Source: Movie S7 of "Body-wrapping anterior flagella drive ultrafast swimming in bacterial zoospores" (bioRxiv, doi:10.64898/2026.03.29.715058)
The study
The authors film the motile, spherical, flagellated zoospores (about 1 µm across) that this soil actinomycete releases from sporangia in water, and examine how they swim, how their flagella are arranged, and how they behave in flow.

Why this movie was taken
It is part of a microfluidic test comparing zoospores with E. coli (strain W3110). In a Y-shaped channel, a cell suspension (upper layer) and cell-free buffer (lower layer) run side by side and form a laminar interface. A strong flow (1 µL/s, 5.9 mm/s) is applied for 20 s, then reduced to a weak flow (10 nL/s, 59 µm/s); times count from the reduction. Left panel: A. missouriensis zoospores (strain not stated for this movie, presumably wild type). Right panel: E. coli. Dark-field microscopy at 24°C, no fluorescent marker; cells appear bright on a dark background. The printed clock runs from 0.0 to 59.9, in seconds. Scale bars 200 µm.

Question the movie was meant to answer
How does the distribution of each kind of cell relative to the interface behave over time under weak flow?

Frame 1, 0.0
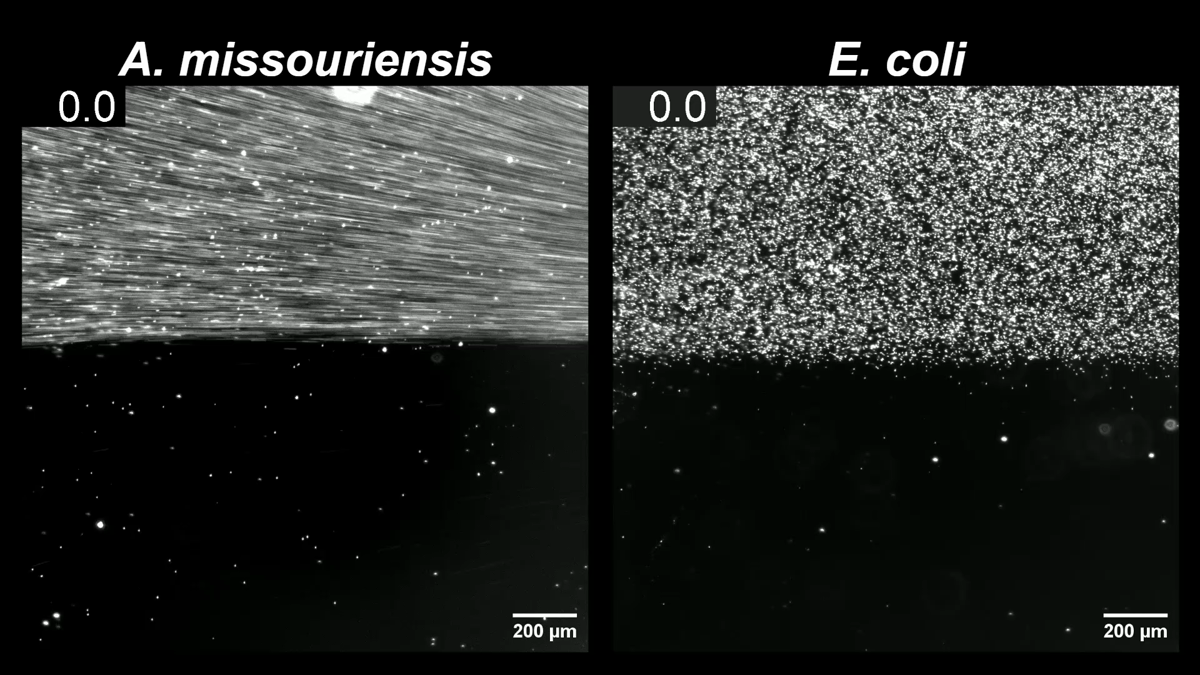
Two kinds of flagellated bacteria are being tested for whether they can leave the stream that carries them. Actinoplanes zoospores are about 1 µm spheres, the dispersal stage released from sporangia into water; E. coli is a rod that, as known from other work, swims with several flagella in runs broken by tumbles. In this laminar channel the cell layer and the buffer barely mix, and a non-swimming particle of about 1 µm should diffuse only some 5–10 µm sideways in a minute. Spread much beyond that would therefore point to swimming, provided the flow itself does not shift the interface. The weak flow, 59 µm/s, is slow enough for swimming to compete with it.

At time zero, flow still dictates where the cells are. Zoospores fill their layer up to a sharp edge and blur into long parallel streaks, so they are still being swept along fast, probably the tail of the strong flow. E. coli cells already appear as separate points, so their flow has apparently slowed, and a sparse fringe lies just beyond their edge. The two panels thus may not start in quite the same flow state. Sharp dots among the zoospore streaks and in the buffer are probably cells or particles stuck to the walls. Neither population has yet entered the buffer in numbers.

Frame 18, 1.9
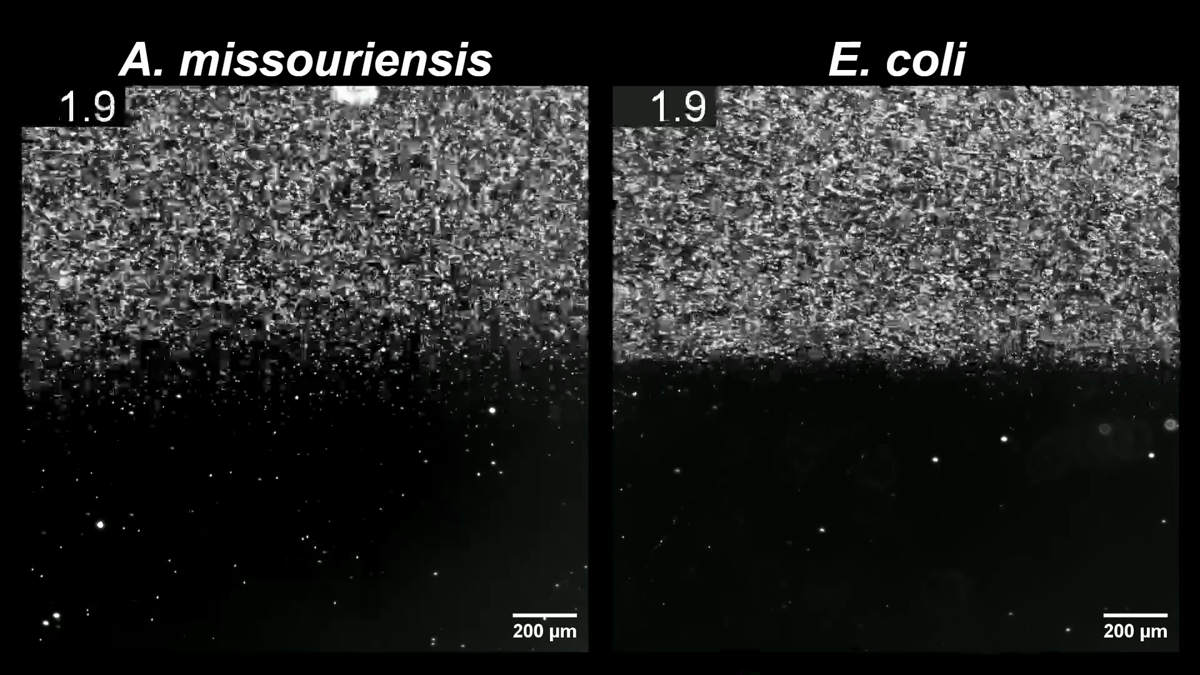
Zoospores start crossing into the buffer almost as soon as the flow weakens. Their long streaks shorten to dashes by about 0.6 s, so the carrying flow is collapsing. From about 0.8 s the edge frays, and by 1.9 s many zoospores lie 100–200 µm into the buffer and a few reach 250–300 µm. A passive 1 µm particle would diffuse only about 1 µm in that time, so the cells are almost certainly swimming, the leading ones probably at 150–200 µm/s or more. The layer also thins just inside its old edge, which suggests that cells are leaving it rather than the whole interface shifting, though a brief disturbance as the flow slows cannot be excluded. Undirected swimming could explain this spread without attraction to the buffer.

E. coli keeps a sharp edge with only its sparse fringe, while its layer still drifts along the channel at about 125 µm/s and is slowing. It may be swimming too, but at the 20–30 µm/s typical of other work, even a straight run would cover only about 40–60 µm so far.

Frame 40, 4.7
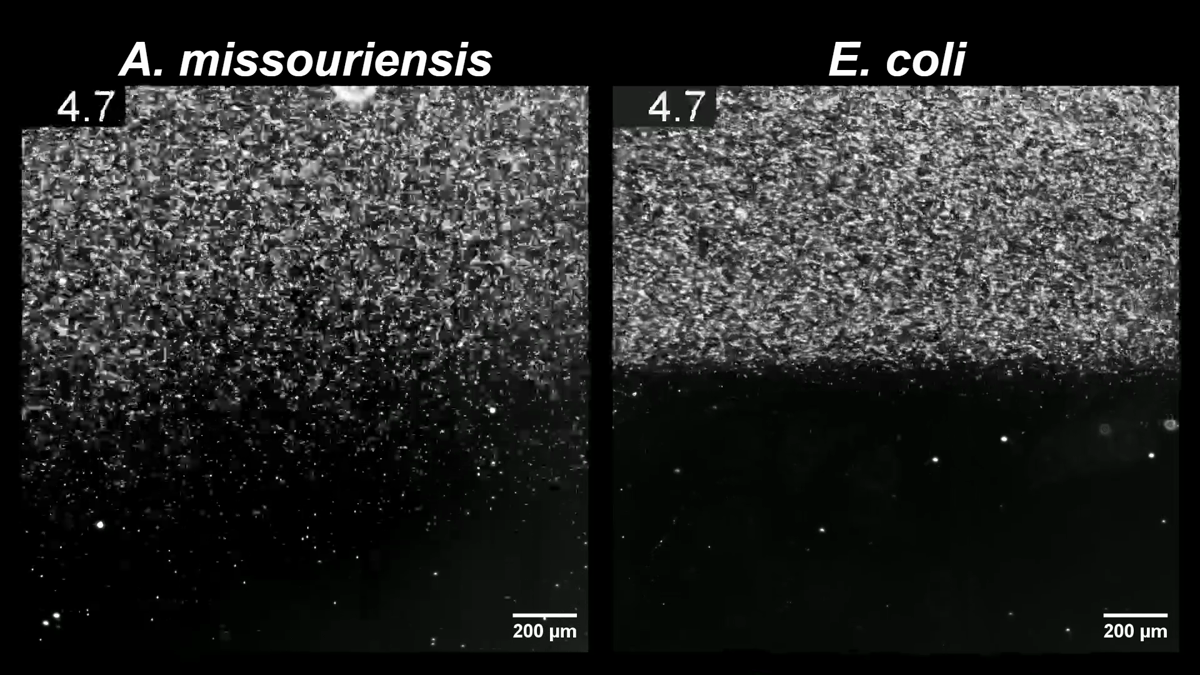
Zoospores keep swimming outward and turn the boundary into a broad gradient. They lie densely about 200–250 µm beyond the old edge, and scattered leaders reach roughly 600–650 µm, while the layer behind the edge thins further. Since 1.9 s the leading distance has grown almost in proportion to time, at about 130–140 µm/s. Fairly straight swimming would do this, but in a dense population the front is made up of the fastest and straightest cells, so it gives a lower limit on their speed and says little about how long a typical cell holds its direction. In other movies of this study, zoospores at 30°C swim at up to several hundred µm/s, and wild-type cells turn abruptly and often. The steady progress also weakens the idea of a brief disturbance from the falling flow. Undirected swimming down the density gradient suffices; nothing yet shows attraction to the buffer.

E. coli still holds its edge, with only a narrow fringe beyond it. That does not mean it is non-motile: with typical runs and tumbles, it would be expected to spread only some tens of micrometres by now.

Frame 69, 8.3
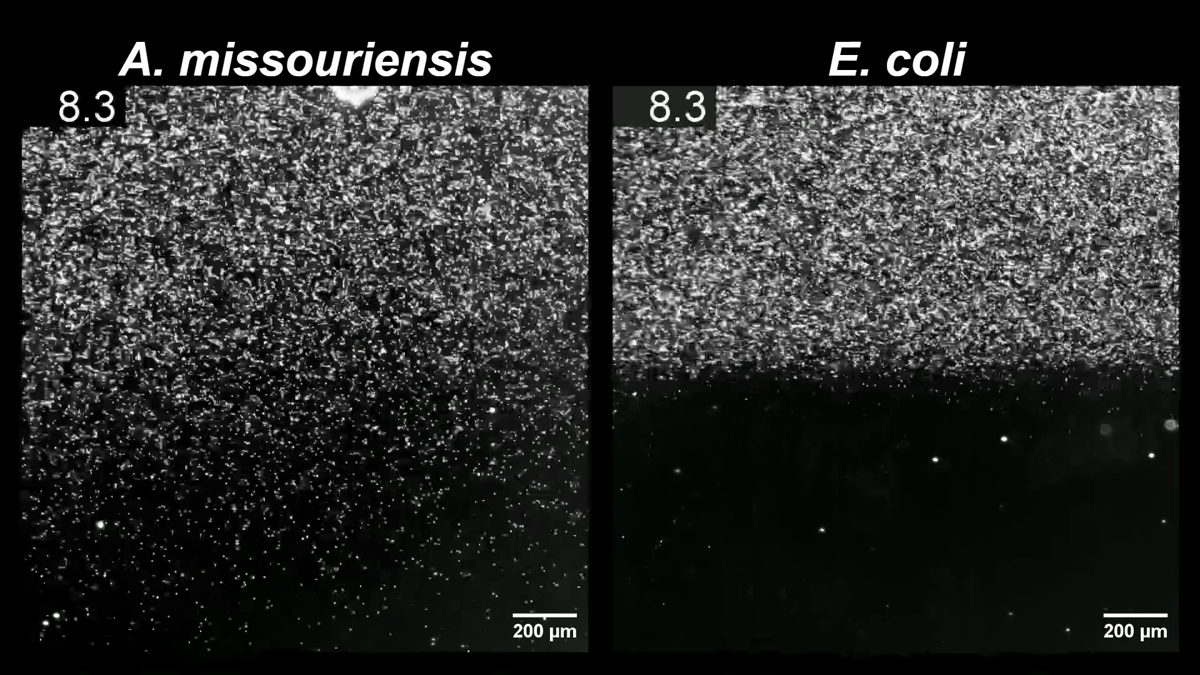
Zoospores have now swum across the rest of the visible buffer. Leaders reached its far limit, about 1,000 µm beyond the old edge, at roughly 7 s, and the dense front follows. Set against 600–650 µm at 4.7 s, the leaders have kept up about 130–150 µm/s with little slowing, so at least the most persistent cells probably make net progress outward for seconds, even if typical cells turn sooner. Since cells may already be leaving view, the leading distance stops being a useful measure. What changes instead is how many have crossed: the buffer is filling and the density gradient is becoming shallower, supplied by cells from deeper in the layer. Random spreading remains sufficient.

E. coli's edge is roughening, with a fringe mostly within about 100 µm and a few cells to about 150 µm. Run-and-tumble swimming would typically give a spread of some 50–90 µm by now, so the contrast is better explained by slower, more often interrupted swimming than by immotility, though these frames cannot settle that. The E. coli layer now drifts along the channel at about 50 µm/s, near the nominal weak flow.

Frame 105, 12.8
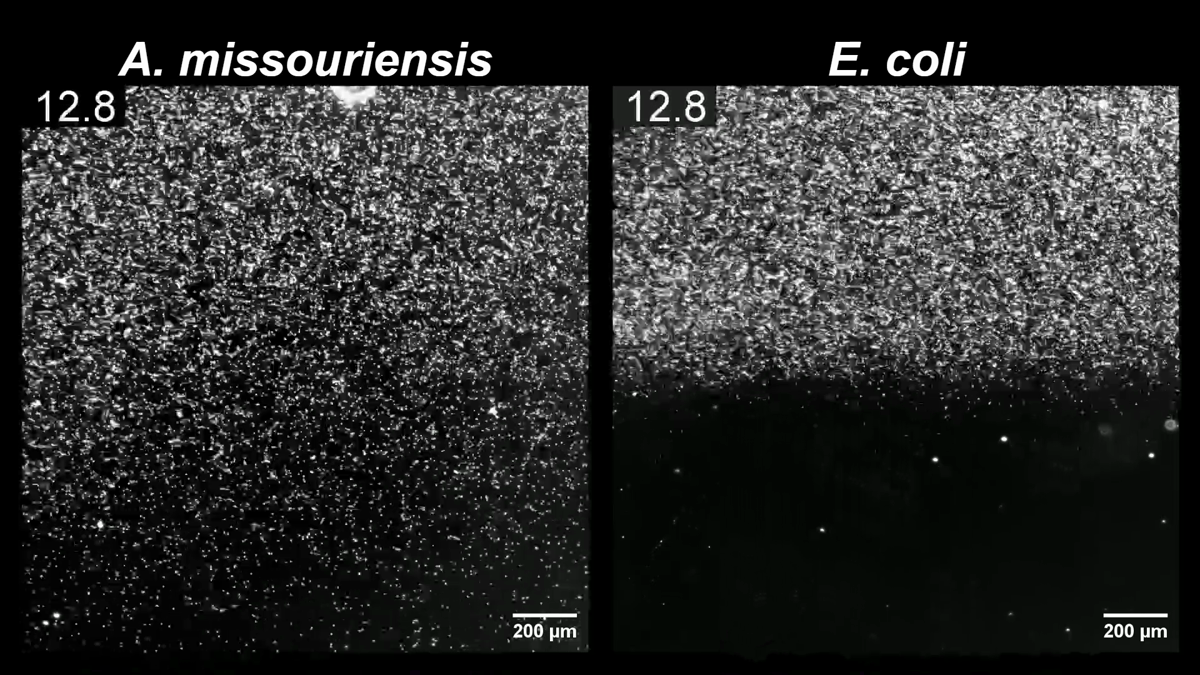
Zoospores keep moving from their crowded layer into the buffer, so the two regions are becoming more alike. Cells thicken through the buffer to the far limit of view, while the source layer stays densest but loses cells. A broad gradient now replaces the boundary and is still substantial: the source layer is almost five times as bright, as a rough guide to cell density, as the buffer 400–800 µm beyond the old edge. No band gathers in the buffer, so random swimming down the density gradient still explains the pattern without attraction.

E. coli's boundary is softening on both sides, and its fringe thins out by about 200 µm. Ordinary run-and-tumble swimming could produce this slow widening. The middle of the edge has also moved some 15–30 µm toward the buffer, so a small sideways shift of the interface may add to it. Its flow has not settled at the nominal 59 µm/s but keeps falling: the E. coli layer now drifts along the channel at only about 35 µm/s, so little new fluid will arrive from upstream.

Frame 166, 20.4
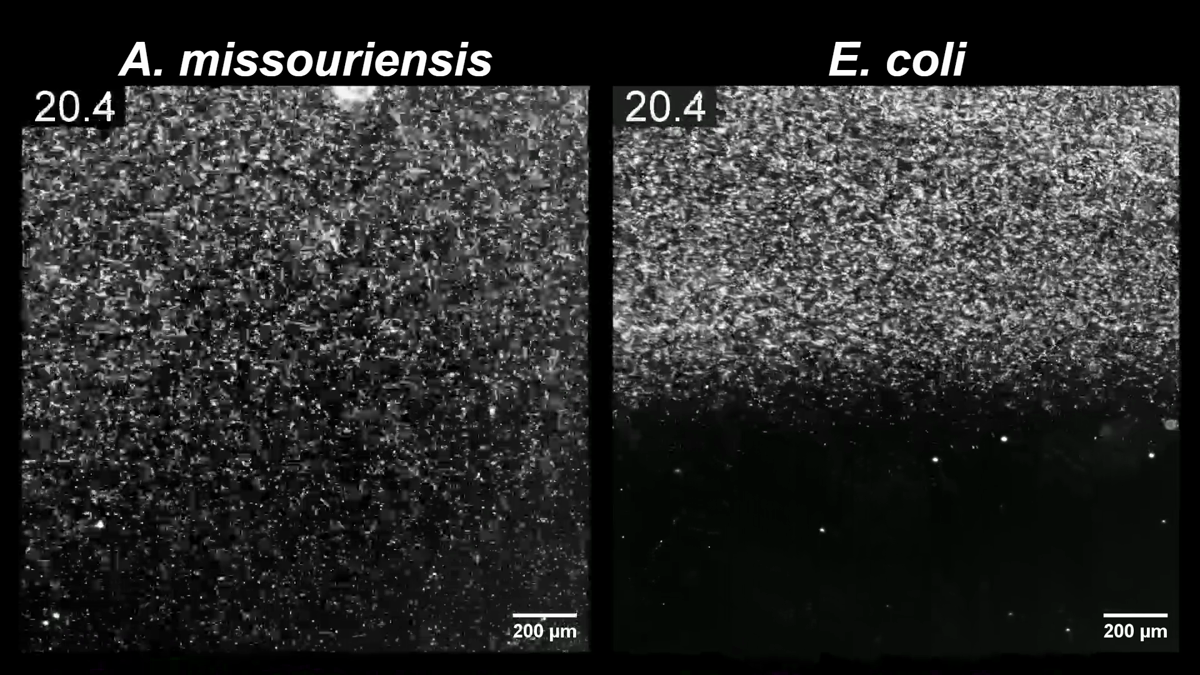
The zoospores are evening out between the two layers, and the net transfer has slowed as the density difference driving it shrinks. The difference is far from spent: the source layer remains about three times as bright, a rough guide to density, as the far buffer, which is still gaining cells. This slowing is what random swimming predicts, because each cell that crosses makes the gradient shallower and raises the number swimming back. Cells show no sign of gathering in either layer, so attraction is still unnecessary. Their dimmer, smeared look is probably compression and says nothing about whether swimming has weakened.

E. coli's boundary has widened from a fairly abrupt edge into a graded zone roughly 200–250 µm across, with cells thinning just inside it as well as appearing beyond. That two-sided softening corresponds to an apparent spreading coefficient of about 200 µm²/s, hundreds of times passive diffusion, and fits slow run-and-tumble spreading, strengthening the case that these cells are motile. The middle of the edge has also moved about 30–60 µm toward the buffer, so a sideways shift of the interface probably contributes, but most of the buffer remains empty.

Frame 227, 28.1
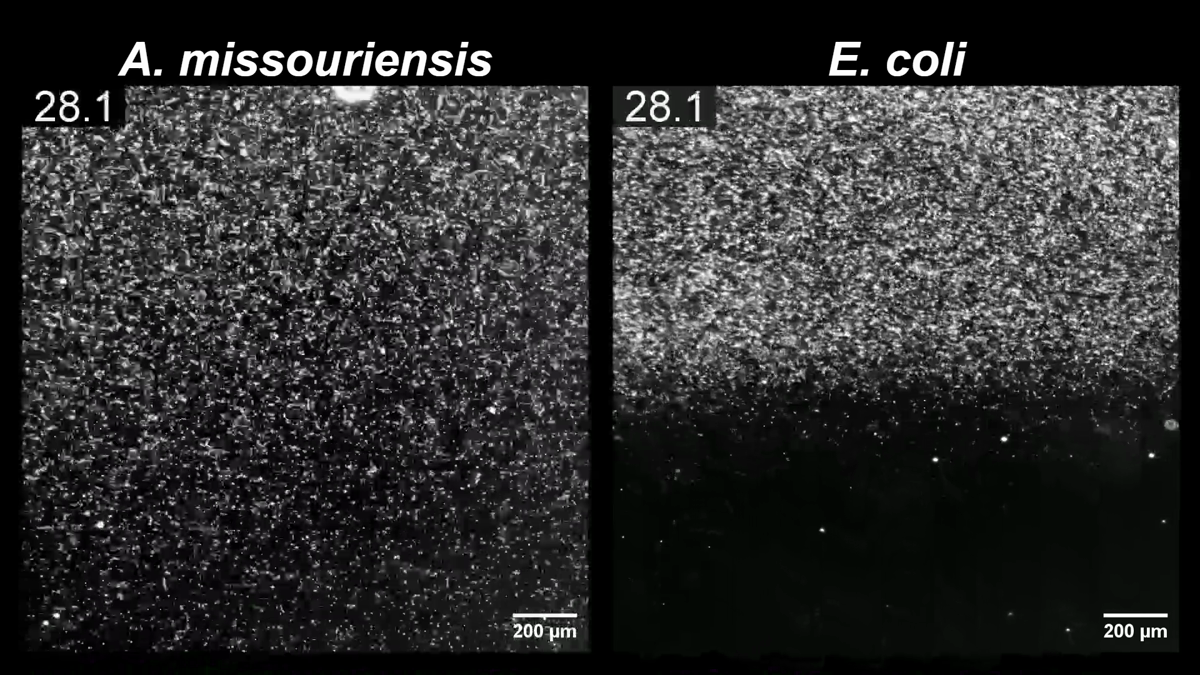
The zoospores keep evening out, more slowly, as many now return for those that leave. The buffer fills further, to the far limit of view, yet the source layer is still about two and a half times as bright as the far buffer, so mixing is incomplete. Cells become better resolved around 25 s, so the dimming at 20.4 s was not a loss of cells. Zoospores still gather in neither layer.

E. coli behaves differently now: its edge stops widening but keeps advancing. Since 20.4 s it has moved another 10–20 µm, about 2 µm/s, with no increase in width, and it lies further into the buffer on the upstream side. Random spreading should widen an edge rather than carry it forward. The dense layer behind it also drifts toward the buffer at about 2–4 µm/s, so the interface itself is probably shifting sideways in this channel. Swimming still acts at its margin, where moving cells 200–300 µm beyond the original edge have about doubled. The flow along the channel has fallen to some 15–20 µm/s in the E. coli layer, well below the nominal 59 µm/s.

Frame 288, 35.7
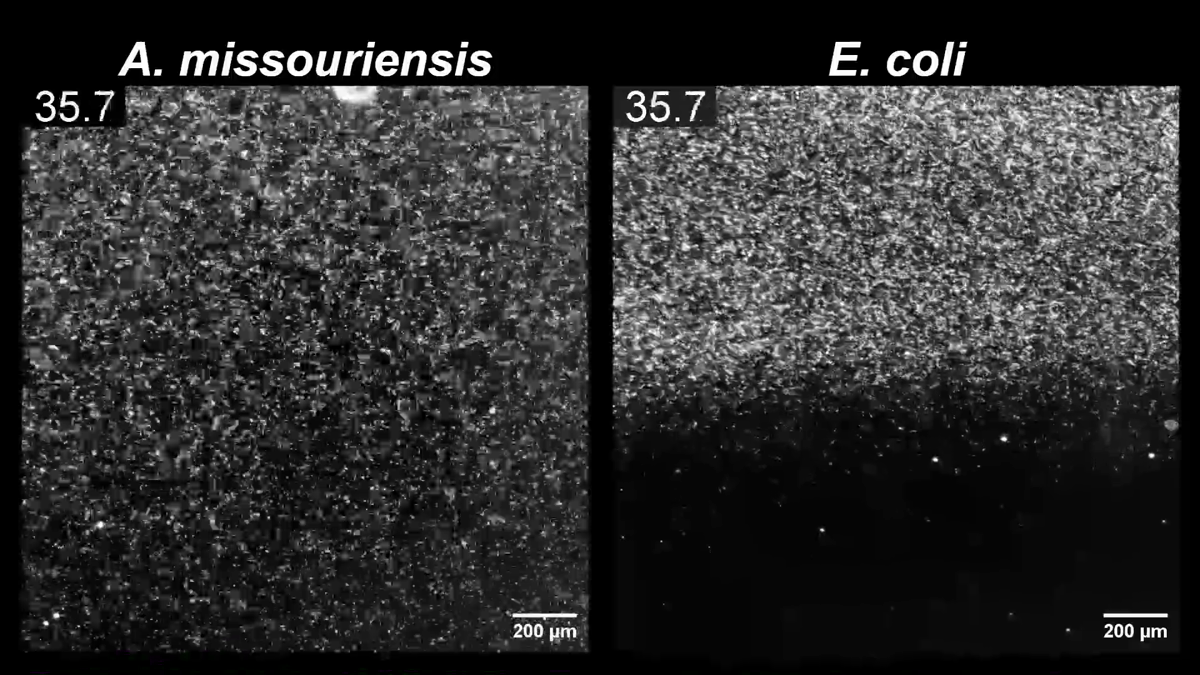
The zoospores are approaching balance, with only a slow net transfer left. At the sharpest moment, about 31.8 s, cells fill the buffer to the far limit of view, and the far buffer has gained slightly since 28.1 s. The source layer is still a little over twice as bright as that far region, so a broad gradient persists across the whole view. They gather in neither layer; the later dimming is compression and no sign of lost motility.

E. coli's edge continues to advance without widening, by another 15–30 µm since 28.1 s, again furthest upstream. The whole dense layer gains extent while losing almost no brightness deeper in, which fits a sideways shift of the interface better than cells merely spreading out of it. More moving cells now lie 300–400 µm beyond the original edge, consistent with slow run-and-tumble swimming ahead of that shifting boundary. In the E. coli channel, flow is down to about 10 µm/s, and fluid has moved about 1.4 mm in all, less than the length of the view.

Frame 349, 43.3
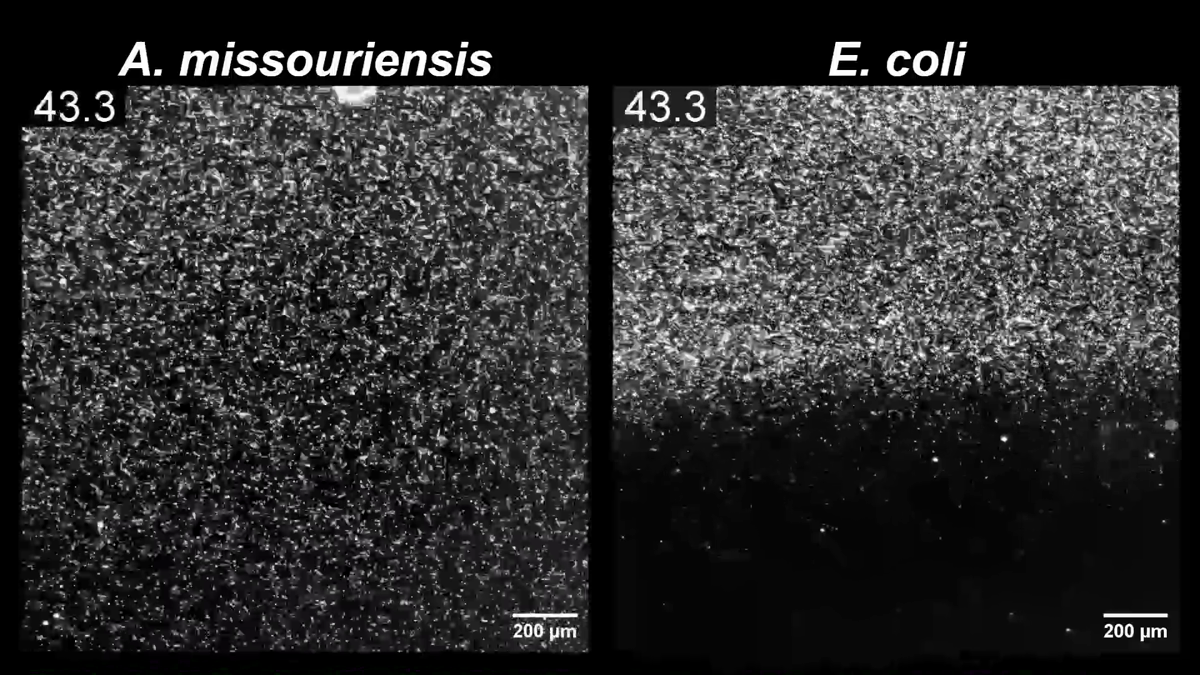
The zoospores change little now: the far buffer gains a few more cells, but the source layer remains about twice as bright, so exchange between the layers is close to balanced rather than complete. At 43.3 s cells fill the former buffer to the far limit of view, with no gathering in either layer. Nothing suggests that they are settling or clumping, so random swimming still suffices. Their alternating sharpness is mostly compression, not a change in activity.

E. coli's edge keeps moving toward the buffer, now about 130 µm from its starting line on the upstream side and 70 µm downstream, still without widening. The fringe ahead of it also fills, and single moving cells reach about 450 µm, apart from the bright points that never move and are probably stuck cells or particles. Fringe cells that can be followed one by one between 25 and 40 s scatter by about 13 µm across the flow in 2 s once their shared drift is removed, where diffusion would give only about 1 µm. These E. coli are therefore very probably swimming; the slow advance of the dense edge is probably mostly a shift of the interface.

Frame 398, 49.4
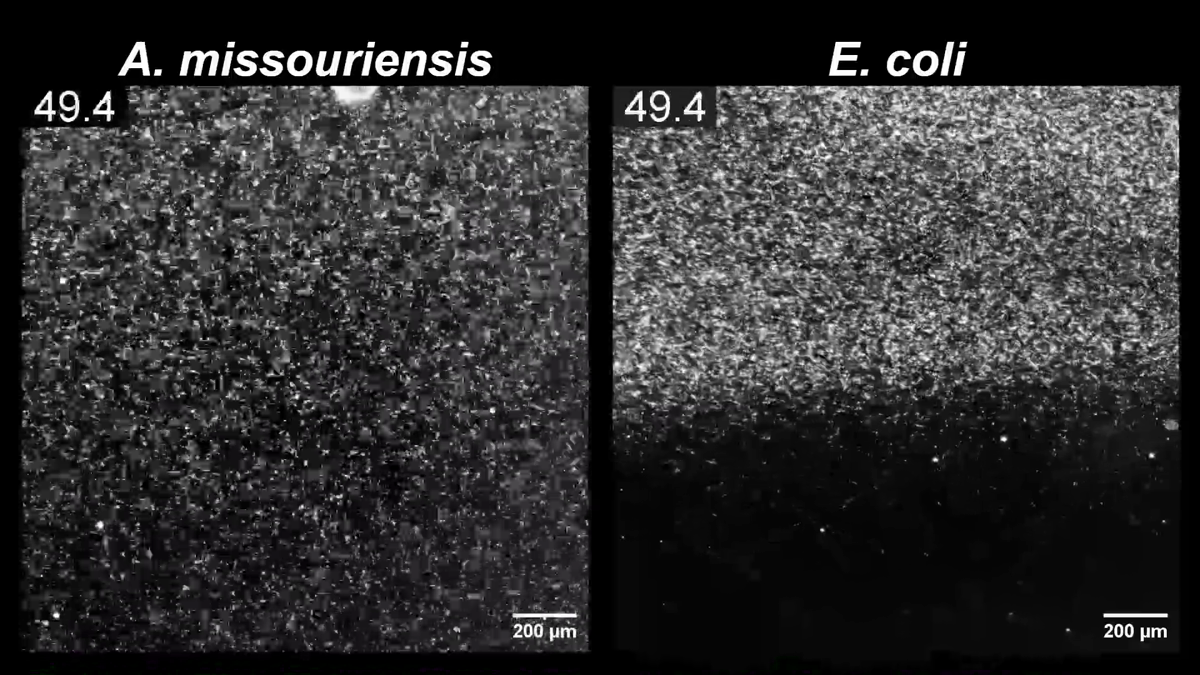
The zoospores do not change measurably. They remain spread through both layers to the far limit of view, with the source layer still about twice as bright as the far buffer and no gathering, so exchange across the old boundary is probably close to balanced. Their dimmer look at 49.4 s is compression smearing, not cells leaving or slowing. The case for swimming rests mainly on the early spread: an already spread population would look much the same for several seconds if it stopped.

E. coli is still changing slowly. Its dense edge has moved another 20–25 µm since 43.3 s, at about 3–4 µm/s, and now slants, standing furthest into the buffer on the upstream side. Random spreading alone would not carry a dense edge forward at a steady rate without widening it, so the interface is probably still shifting. Beyond the edge the fringe keeps filling, as slow swimming would do. Its layers nonetheless stay distinct after nearly 50 s, so swimming carries few E. coli far into the buffer on this timescale.

